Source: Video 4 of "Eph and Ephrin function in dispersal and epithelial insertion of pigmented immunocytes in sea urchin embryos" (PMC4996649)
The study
The authors follow pigmented immunocytes, cells that arise in the vegetal plate of embryos of the purple sea urchin Strongylocentrotus purpuratus, and test what signalling between the receptor Sp-Eph and its ligand Sp-Efn does in their behaviour and distribution.

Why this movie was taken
It is part of the basic description of immunocyte behaviour, and no experimental perturbation is stated. It is a live recording of a 48 h embryo, lasting 90 min in a single panel of 310 frames (about 17 s apart if evenly spaced). Live imaging in the study was on a confocal microscope at about 16°C. The bright green cell is presumably the pigmented immunocyte. The caption does not name the fluorescent label; elsewhere the paper uses a DGP:GFP reporter for these cells, as well as membrane GFP and Lifeact-GFP. The red signal is not explained. No scale bar or clock is visible in the first and last frames.

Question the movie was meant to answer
What do the shape, protrusions and position of a single pigmented immunocyte do over this period?

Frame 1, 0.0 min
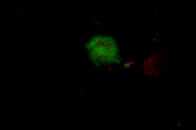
The labelled cell is presumably a pigmented immunocyte, a mesoderm-derived cell that arises in the vegetal plate, invades the ectoderm and makes the naphthoquinone echinochrome. From other work, these cells settle among and beneath the epithelial cells of the aboral ectoderm, extend and retract actin-based processes, and gather at wounds or microbes, so shape and position say whether a cell is resting, probing or travelling. Sp-Eph and Sp-Efn are contact-dependent partners that could tell the cell where to stay; this unperturbed recording provides the baseline behaviour.

At the start the immunocyte is compact, neither stellate nor strongly elongated, but its edge is not smooth: a blunt lobe projects from one side and a short, tapered point from roughly the opposite side, so it has no clear single leading edge. The label fills the body, as cytoplasmic GFP would, though a flattened membrane-labelled cell could look similar. The second-channel signal in the body and in the dimmer neighbour may be echinochrome autofluorescence, making that neighbour perhaps an immunocyte without the reporter, since injected transgenes are inherited mosaically. The ectoderm is unlabelled, so the cell's depth and contacts cannot be read. One frame cannot show whether either projection is advancing or withdrawing.

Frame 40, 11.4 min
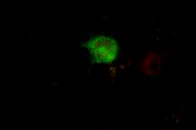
The immunocyte is probing its surroundings without travelling: it builds and withdraws short processes within minutes while its body stays nearly in place. The tapered point facing the dimmer neighbour sharpens by about 2 min and is gone by about 4 min, so it was a transient process. Small spikes come and go elsewhere, including one near 9 min, while the blunt lobe on the opposite side persists and is now drawn into a narrow process. Local actin assembly against cortical contraction probably drives this turnover; with no side winning for long, the body has no net pull.

The label is now brighter on the side that lost its point, perhaps because retracted cytoplasm thickened there, though a focus shift could do the same. A GFP-poor patch with second-channel signal persists, fitting pigment vesicles that exclude cytoplasmic GFP. The neighbour's signal surrounds a dark hollow, possibly its nucleus or a vacuole. Granules between the two cells string out and rearrange, perhaps carried in an unlabelled process.

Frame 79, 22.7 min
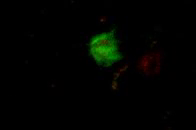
The immunocyte has shifted its protrusive activity toward the dimmer neighbour while its body stays nearly in place. The long-lived projection on the far side lasts to about 21 min, then is withdrawn and that margin rounds up. The side facing the neighbour now carries a thin spike and a broader pointed lobe with a concave edge between them. Such an edge could form if the cortex contracts between two anchored processes, but adhesion isn't visible here.

Hair-thin processes, probably filopodia, also appear: one near 13–15 min beneath the body is gone as a distinct thread by 17 min, and another reaches toward the neighbour. So the side that lost its first point was not quiet for long. The bright focus there recurs near 15 and 21 min, close to new processes, which weakens my retracted-cytoplasm explanation; local thickening or focus remains possible.

The granules align into a longer chain, consistent with transport in an unlabelled process, but no contact with the immunocyte is resolved.

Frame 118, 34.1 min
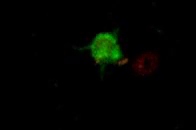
The immunocyte now extends processes in several directions while its body stays put, so the bias toward the neighbour I described earlier did not last. A small spike on the far side lengthens from about 28 min into a thin process over half a body width long. The spike on the neighbour's side persists, and a process beneath the body forms by 24 min, thickens, shortens and is slender again by 34 min. Such staggered turnover suggests independently controlled patches of actin assembly rather than one dominant front.

By 26.5 min the pointed lobe stretches into a tapered arm whose tip meets a granule, then shortens by 28.5 min. The granule chain meanwhile collapses toward the cell, ending as a compact cluster beside the lobe and a smaller one at the body's edge. The arm may have hauled the granules in, possibly toward engulfment, but they could equally be pigment carried in the immunocyte's own GFP-poor process or in another cell; uptake isn't visible. The neighbour edges slightly closer, without resolved contact.

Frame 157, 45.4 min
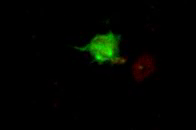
The immunocyte keeps one process while dismantling others, so its processes differ in lifetime and its body still doesn't travel. The far-side process, fainter near 38 min, is longest at about 41–43 min and draws back a little to a distinct, curved strand by 45 min; its persistence from about 28 min suggests stabilisation by adhesion or a lasting actin core. It apparently exerts too little net pull to move the body. The process beneath the body instead broadens and shortens by 36 min, becomes a ragged fringe by 38 min and is largely absorbed by 40 min, leaving short, changing spikes. The pointed lobe facing the neighbour also withdraws.

The bright focus persists beside this smoother margin, weakening its link to new protrusions. The granule cluster on the neighbour's side shrinks by 40 min, just as other granules appear beside the base of the far-side process from about 38 to 41 min; the first cluster then reappears against the body and lengthens toward the neighbour by 45 min. That reversal makes my suggestion of granules being hauled in for engulfment less likely. Pigment moving under or through the cell, in and out of the section, fits better, though whose it is remains unclear.

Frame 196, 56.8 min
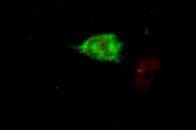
The immunocyte is becoming polarised along one axis, although its body elongates rather than travels. Its long-lived far-side process reaches slightly farther out, and from about 53 min cytoplasm widens its base into a cone, while the opposite margin holds or edges outward. The process may be anchored well enough for the cortex and cytoplasm to be drawn into it, but the rear hasn't released.

Toward the neighbour, the granule cluster leaves the immunocyte's edge by 51 min and reaches the neighbour's margin by about 54.5 min. This favours pigment carried in a retracting process of the neighbour, though transfer from the immunocyte remains possible. The immunocyte sends a thin process after it from the bright focus. From about 54.5 to 55 min its tip meets the granules at the neighbour's margin with no gap resolved in this view, so the two cells probably touch, unless they lie at different depths. The thread breaks up by about 55.5 min and is a stub by 57 min, so any contact lasts about half a minute. The focus fades as this process forms, so I discounted its link to protrusion too soon; it may be a local store of cytoplasm or actin-rich cortex.

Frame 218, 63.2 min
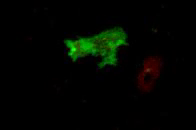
The immunocyte turns its long-lived far-side process into a broad arm, while its opposite margin also pushes outward, so it stretches in both directions. From about 58 min the cell body fills forward along the thin process, whose tip barely advances, and by 62–63 min that end flares into a short-pointed front. The process thus probably served as an anchored guide for actin-driven spreading and cytoplasmic flow. A bright focus at its base travels with the front, again linking such foci to protrusion.

The side facing the neighbour first flattens, then from about 60 min its two corners grow into divergent lobes, the lower with a thin side process. It is therefore not the passive rear I implied. A GFP-rich oval, possibly the nucleus, moves into the arm by nearly a third of the cell's starting width, flanked by GFP-poor, probably pigment-rich zones.

The neighbour's bright granule, beside its dark hollow, moves the opposite way from about 60 min, so the two cells' interiors are separating. That fits retreat after the possible touch at 55 min, but also two independent movements. This granule was already there before the travelling cluster arrived and doesn't brighten as the cluster disappears at the margin, so the cluster's fate is not shown.

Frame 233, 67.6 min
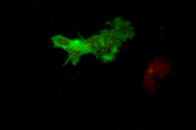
The immunocyte is being stretched by competing fronts and its interior follows one of them: its length grows by roughly a third in about four minutes, while the GFP-rich oval, the possible nucleus, advances toward the far side by about a third of the cell's starting width. The far-side front splits at its corners. One corner advances steadily into a longer arm, and pockets of second-channel signal enter it by 66 min, consistent with pigment vesicles following the protrusion. The other becomes a blunt branch, joined by a thin, probably filopodial process from about 66.5 min. The bright focus at this front is gone by 66 min although the arm keeps advancing, so such foci are not needed for continued extension.

Toward the neighbour, the upper lobe spreads into a dim, ragged sheet, probably thin, while the lower lobe shortens and its side process regrows briefly, then withdraws. The interior travels without rear release, so this combines spreading with internal displacement rather than whole-cell migration.

The neighbour moves away at the same time, and the distance between the oval and its bright granule grows by nearly half a starting cell width. Its hollow opens to the side facing away from the immunocyte. Because this signal probably maps pigment rather than the cell border, an open crescent could still surround a nucleus.

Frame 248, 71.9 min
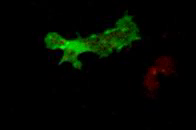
The immunocyte keeps stretching from both ends, lengthening by roughly another sixth, while the GFP-rich oval, the possible nucleus, slows and nearly stops. The main arm's tip swells into a rounded head beyond a narrower neck; second-channel pockets occupy the head, so pigment vesicles probably continue to enter it. The branch's thin process persists as its base broadens, while its blunt tip extends and becomes a knob on a narrow stalk by 71 min. Local cytoplasmic flow and uneven cortical constriction could produce these shapes.

From about 68 min a bright focus builds in the notch between arm and branch and stays there, so it may mark thickened or contractile cortex rather than an advancing tip.

Toward the neighbour, the lower lobe is absorbed by 72 min as the upper sheet advances and sprouts spikes, simplifying that half into a broad band. Protrusion there is being consolidated, but with neither end releasing, the cell still isn't migrating.

The neighbour's hollow widens on its open side. In a bright-field recording from the same study, pigment in single immunocytes opens and closes around a clear zone in this way, so the change need not mean a curved or two-lobed cell and doesn't rule out a nucleus.

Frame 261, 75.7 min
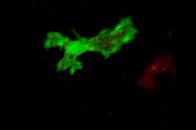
The immunocyte stops lengthening and shifts its advance from the main arm to the branch. The arm's tip holds station while its head turns from round to blunt and square-ended. The branch's thin process, meanwhile, is swallowed from about 74 min as its base fills into a broad lobe carrying second-channel pockets, probably pigment vesicles; its knob widens and sprouts a short prong. This repeats the earlier sequence of a thin process filled by cytoplasm, so filopodia probably guide where lobes form.

Toward the neighbour, the broad band loses its spiked lower corner by about 75 min and its end draws back slightly, leaving a narrower lobe with bright edges, perhaps contracting cortex. This may be the start of rear release, but the GFP-rich oval hasn't moved forward. A spike on the flank appears by 74 min, thickens into a wedge and shortens, while a thin process near the oval lengthens from 75 min.

The notch focus I called stationary is no longer distinct, so it was transient.

The neighbour flattens into an open crescent and extends one end sideways.

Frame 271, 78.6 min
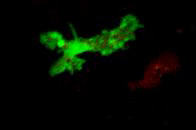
The immunocyte advances on both far-side fronts again and recovers its opposite end, so the rear release I suggested last time has not followed. The branch's outer lobe extends throughout, tapering to a point by about 78 min before its tip blunts; its prong is absorbed early, and the inner lobe becomes a spiky fringe. The main arm's rounded head moves slightly outward as a bright focus builds at its neck from 77 min, probably local thickening or constriction.

GFP-poor pockets at the bases of both arms stay put while the tips move, so some presumed pigment vesicles are held at these junctions rather than carried forward. The GFP-rich oval draws out into a teardrop toward the body, which could be a nucleus under tension or pooled cytoplasm. Total GFP signal rises by about a fifth in three minutes and the neighbour's signal by a similar share, so both cells may be flattening into, or drifting into, the optical section, and not all the added area is new protrusion.

Toward the neighbour, the end narrows, then rounds up and sends out a spike. The thin process near the oval lasts and thickens at its base, but hasn't yet filled into a lobe.

The neighbour keeps lengthening its sideways process, which gains a small knobbed tip, so it too is actively protrusive.

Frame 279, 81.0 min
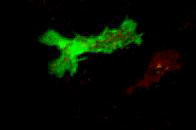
The immunocyte holds its stretched, three-ended shape while rebuilding each end, so its protrusive activity stays high with little net movement. The thin process near the GFP-rich oval shortens from about 80 min and is a stub by 81 min without filling. This narrows my earlier idea: a filopodium can precede a lobe, but many are simply withdrawn, perhaps when adhesion fails.

The main arm loses its constricted neck as the bright focus there merges into a thicker, tapered shaft, suggesting relaxed constriction and cytoplasm flowing through. The branch's pointed outer lobe becomes broad and blunt, while its spiky inner fringe resolves into a finger and, from about 80 min, a separate thin spike.

Toward the neighbour, a spike lengthens by 79.5 min and is largely withdrawn by 80.7 min, as the upper lobe draws back slightly and the lower corner grows into a knob. That end is redistributing protrusion rather than releasing.

The neighbour's sideways process thins and reaches slightly farther, still without contact.

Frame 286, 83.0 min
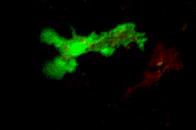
The immunocyte keeps its stretched, three-ended shape while its branch swaps thin processes for rounded lobes. The branch's side spike is gone by 81.6 min and its finger is absorbed by about 82 min. The outer lobe then swells and moves slightly outward beyond a narrowing neck, where the presumed pigment pockets remain. Cortical constriction there could push cytoplasm into the lobe, as suggested for the main arm. That arm's tip draws back slightly, and its neck focus, which I had called merged, stays distinct until about 82 min.

A flank spike appears by 81.6 min, fills into a bright wedge, then rounds into a knob by 83 min, giving another spike-to-lobe sequence within two minutes. On the opposite flank a thin, probably filopodial process lengthens again near the site beside the oval where one was withdrawn about two minutes earlier, so that patch of cortex may stay primed for protrusion.

Toward the neighbour, the upper lobe loses its spike and settles back as the lower corner advances. The neighbour raises a point on its facing edge, and the gap narrows by more than a third without visible contact. An enclosed dark hollow reappears beside its bright granule by about 82 min, consistent with a nucleus coming back into the section.

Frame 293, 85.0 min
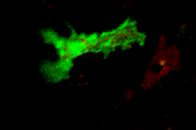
The immunocyte is converting rounded lobes into flatter, ragged protrusions while its body and the GFP-rich oval stay put. The flank knob spreads and dims by 83.9 min, becoming a fringe that sprouts a thin spike, so the spike-to-lobe sequence can run on back to spikes, probably as cytoplasm drains and cortical actin reorganises. The branch's inner lobe merges into a broader shaft by 84.5 min while its outer lobe dims and edges outward. That widening of the neck argues against my suggestion that sustained constriction drives the lobe; thin spreading fits better, though focus could contribute. The main arm's head narrows and dims, while the nearby filopodial process persists and lengthens.

Toward the neighbour, the upper lobe sharpens into spikes from 84.5 min as the lower corner withdraws its downward point.

The neighbour extends its facing point into a narrow process. Its sideways process loses its visible shaft and the base draws back, leaving the tip isolated; a very thin tether, an out-of-focus link or a shed fragment could explain this.

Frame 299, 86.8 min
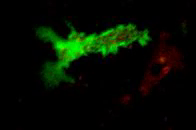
The immunocyte stretches further along its axis, extending its main arm while its GFP-rich oval stays put. The arm reaches steadily outward as a dim, smooth finger, probably a thin cytoplasmic extension. In the branch, bright cytoplasm withdraws from the inner side of the shaft by about 85.9 min, narrowing the neck. Its lobe stays dim, spreads slightly and sends a thin process from its inner corner, better explained by thin actin-driven spreading than by cytoplasm squeezed through the neck.

Toward the neighbour, the upper spikes withdraw as the lower corner extends a point by 85.9 min; it nearly reaches the neighbour's facing process at 86.2 min, then blunts without resolved contact. The flank's spike gains a second beside it, and both merge into a broad, toothed lobe. The filopodial process persists as its base fills.

The neighbour's detached tip shifts in the same direction as its lower end extends, which suits a hidden tether but could be drift. Its enclosed hollow becomes larger and rounder, with a second bright granule at its edge, which suits a nucleus ringed by pigment.

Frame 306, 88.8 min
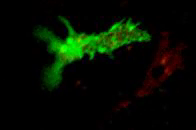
The immunocyte stays anchored and stretched while it replaces broad protrusions with slender ones. The filopodial process beside the main arm lengthens and thickens throughout, its base filling into a cone with a bright focus at its root from about 88.3 min. This suggests stabilisation and cytoplasmic entry, though it hasn't become a lobe. The main arm dims without a clear advance, while the branch withdraws its inner side process by about 88 min and narrows to a smooth club, so its spreading has reversed.

Toward the neighbour, spikes fan out along the upper edge from 88.3 min as the ragged end tapers to a blunt point. A new flank spike grows nearer the GFP-rich oval from 88 min, while the oval stays put: vigorous protrusion still isn't producing travel.

The neighbour extends its lower end toward its isolated tip, which elongates along the same line, favouring a thin or out-of-focus link over a shed fragment. It also raises a second process from its far side; no contact with the immunocyte is resolved.

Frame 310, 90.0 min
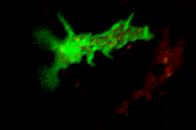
The immunocyte ends the recording still stretched and probing, consolidating several small spikes into fewer, longer processes while its body and GFP-rich oval hold position. Along the upper edge toward the neighbour, the fan of spikes collapses into one broad stub by 89.4 min, which then narrows into a long, thin spike, perhaps as separate actin bundles merge. The flank spike near the oval lengthens, forks at its tip around 89.4 min and ends in a small hooked foot. A second one grows from a wedge into a finger.

At the end facing the neighbour, a bright transverse band forms by 89.7 min behind a dim, advancing tip, possibly a fold or actin-rich cortex behind a thin extension. The gap narrows, but contact isn't resolved. The main arm and branch dim without clear retraction, as thinning or focus drift could cause.

The neighbour's lower end forks and nears its isolated tip, further favouring a hidden link.

Over 90 min, this unperturbed cell has gone from compact to multi-armed by continual protrusion. Its GFP-rich oval has moved about three quarters of a starting cell width since 57 min, mostly before 71 min, without the rear letting go. Total signal from it and its neighbour has more than tripled since about 57 min, so flattening or drift into the section contributes to the apparent growth.

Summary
Pigmented immunocytes probe tissue by building and dismantling processes, probably through local actin assembly opposed by cortical contraction and adhesion. Here the presumed immunocyte starts compact. Until about 45 min it extends and withdraws spikes, filopodia-like threads and short lobes within minutes, while its body stays nearly in place. On the side away from the dimmer neighbour, where a projection had already come and gone by about 21 min, a thin process lengthens from about 28 min and outlasts the others. At about 55 min another thread briefly meets granules at the neighbour's margin. From 53–63 min cytoplasm fills along the lasting process, turning it into a broad arm. The opposite end advances too, so by 72 min the cell is strongly elongated, with a forked far end. Between 57 and 71 min the GFP-rich oval, possibly the nucleus, moves about three quarters of a starting cell width toward the far side, then largely stays. From 72–90 min the cell exchanges spikes, lobes and ragged sheets at all ends without sustained rear release. The neighbour, perhaps an immunocyte without the reporter, moves the other way and its visible signal also becomes branched.

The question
The immunocyte goes from compact (0.0 min), through round with one thin process (45.4 min), to forked and elongated (71.9 and 83.0 min), ending over three times its starting length with several slender processes (90.0 min). Most spikes last minutes; one process persists and becomes an arm. Position changes in one episode: the body is nearly still until about 57 min, its interior then shifts as the arm fills, and it settles by about 71 min. The ends move farther than the interior, so this is spreading with internal displacement rather than migration with a trailing rear. The answer is partial. The movie shows one pair in one view, without ectodermal landmarks, depth or scale. Total GFP signal more than triples from 57 to 90 min, and the neighbour's signal rises by a similar factor, which growth of protrusions alone cannot explain. Both cells probably flatten into, or drift into, the optical section, so the compact start may understate their true extent. The movie does not test Eph–Efn signalling.

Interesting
First, a lasting thin process becomes an arm (28–63 min), and a shorter thread on the branch fills at 74–76 min. Anchored filopodia may guide spreading, although many threads just withdraw. Protrusions also recur near old sites, on the far side and beside the oval, so patches of cortex may stay primed. Confidence: moderate. Test: image Lifeact-GFP with an adhesion marker in many cells, and cut threads by laser before they fill.

Second, granules lying against the immunocyte at 45 min reach the neighbour's margin by about 54.5 min, where the immunocyte's thread meets them for about half a minute. This could be pigment in the neighbour's retracting process, or transfer between cells; the granules are lost at the margin, so uptake isn't shown. Confidence: high for the movement, low for contact and cause. Test: membrane-label both cells, identify echinochrome spectrally and record in three dimensions.

Third, the cells' interiors separate after that possible touch: from about 58–60 min the oval and the neighbour's bright granule move in opposite directions, and by 72 min they are about one starting cell width farther apart. Opposite motion is not explained by movement of the whole field in one direction. Retreat after contact, a shared cue, a response to illumination, or coincidence could explain it, and both cells later extend toward each other again. Confidence: high for the separation, low for the cause. Test: compare many pairs with and without touching, at different light doses, with and without Eph–Efn inhibition.

